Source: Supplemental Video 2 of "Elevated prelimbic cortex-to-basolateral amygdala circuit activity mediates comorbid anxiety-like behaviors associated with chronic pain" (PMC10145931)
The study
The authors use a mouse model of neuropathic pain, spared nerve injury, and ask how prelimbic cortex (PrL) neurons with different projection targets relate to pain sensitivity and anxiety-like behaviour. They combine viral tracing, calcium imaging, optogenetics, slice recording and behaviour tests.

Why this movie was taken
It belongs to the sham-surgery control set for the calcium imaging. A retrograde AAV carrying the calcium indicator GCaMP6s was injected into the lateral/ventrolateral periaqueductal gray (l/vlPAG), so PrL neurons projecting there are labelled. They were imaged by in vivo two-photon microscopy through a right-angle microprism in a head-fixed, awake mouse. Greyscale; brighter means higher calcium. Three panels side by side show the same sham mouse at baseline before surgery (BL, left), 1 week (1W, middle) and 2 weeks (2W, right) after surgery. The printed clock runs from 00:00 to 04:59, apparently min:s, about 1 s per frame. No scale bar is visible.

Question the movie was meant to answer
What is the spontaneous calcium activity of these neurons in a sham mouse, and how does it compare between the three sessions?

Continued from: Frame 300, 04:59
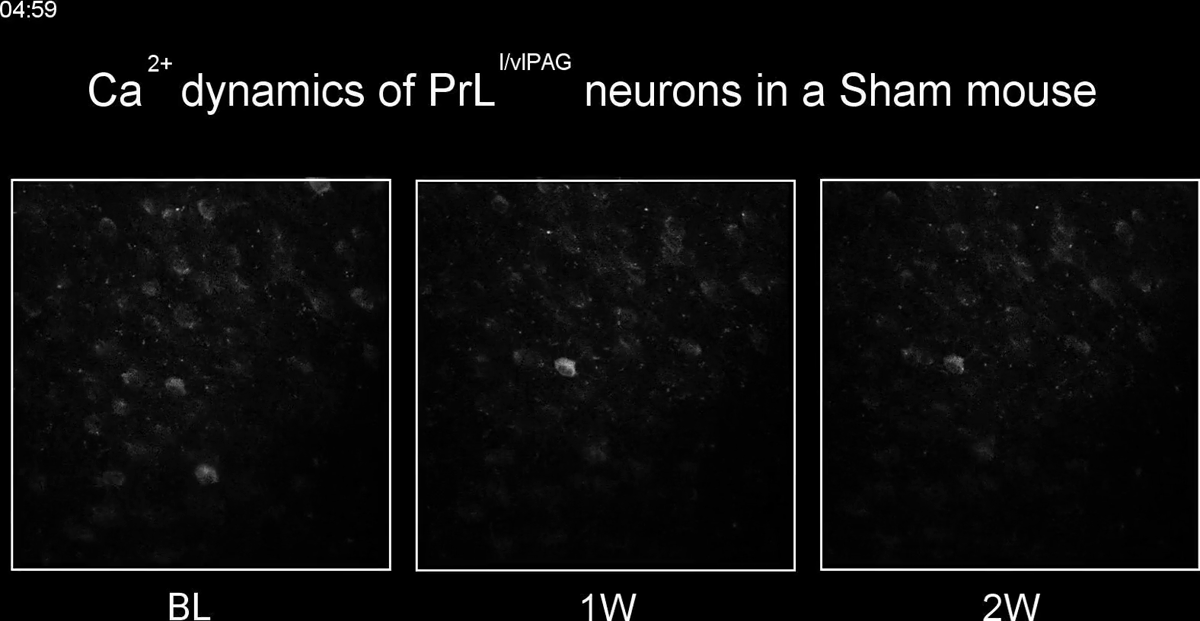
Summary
Prelimbic neurons projecting to the l/vlPAG integrate cortical and thalamic input and fire intermittently; calcium entering during spiking brightens GCaMP6s, which fades as calcium is cleared. Several somata keep the same positions relative to the central cell, so many of the same neurons were probably followed from BL to 2W. In each session most cells were dim and a few fired brief, separate episodes, typically losing more than half of their signal within a second. Larger subsets became active together for a few seconds: at BL (01:05, 03:14, 03:41, 03:55, 04:09, 04:50-04:56), at 1W (00:42, 01:31, 01:37, 03:20, 03:30, 04:02, 04:12, 04:26) and at 2W (02:17-02:20, 02:28, 04:06-04:10). Lulls separated them, some lasting most of a minute, as at 2W after 00:43 and, apart from single cells, at 1W between 01:52 and 03:04. Neurons joined and left these groups independently, which favours shared input to overlapping subsets over a fixed unit. The central cell glowed at rest and often peaked apart from the others, most strikingly at 1W at 00:54 and 02:54, when its dendrites lit up too. By 04:59 the BL deeper neuron and the 1W central cell remained prominent, while 2W was mostly quiet.

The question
The movie answers this largely for one animal. Spontaneous activity in these neurons is sparse, intermittent and loosely co-ordinated, with the same style in all three sessions. Counted over the matched field from 00:36 onward, brightening events number about 210 at BL, 200 at 1W and 155 at 2W. Activity is thus stable at 1W and about a quarter lower at 2W, a difference that holds whichever brightness threshold is used. The 2W reduction is partial: long lulls are broken by the broad activations at 02:17 and 04:06. It could reflect a slightly different depth, indicator level or the animal's state as well as less firing, and one mouse cannot decide. The same count in the study's companion movie of one SNI mouse falls much further, from about 90 to 45 to 30, although far fewer cells are visible there after injury. That contrast fits a largely stable sham, but whether neuropathy causes the fall needs cell-matched counts and more mice.

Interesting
1. The deeper neuron, lower peripheral soma and small upper cell were co-active at BL (03:41), 1W (03:30) and 2W (04:08). Their signals correlate in every session (about 0.4-0.8), more than when one trace is shifted in time, and this survives removal of field-wide brightness changes. Shared input lasting weeks is therefore moderately well supported, although members also fire apart. Direct connections between the cells are an alternative. Paired slice recordings and mapping of their inputs could separate these.

2. The central cell often fired without the ensemble (1W 02:54 and 03:34, 2W 03:59), and its correlation with it is weak in every session. Its resting brightness rose at 1W, by roughly a third, and was close to BL again at 2W; large bursts were commonest at 1W. A lasting effect of surgery is therefore unlikely; focal depth, indicator level or a transient rise in firing could explain it. A calcium-independent marker and slice recording could separate these.

3. Broad activations lasted seconds and alternated with lulls, perhaps following arousal or movement. Confidence is low because behaviour is not shown. Simultaneous pupil, whisker and locomotion recording would test this; silencing candidate thalamic inputs could then identify the source.

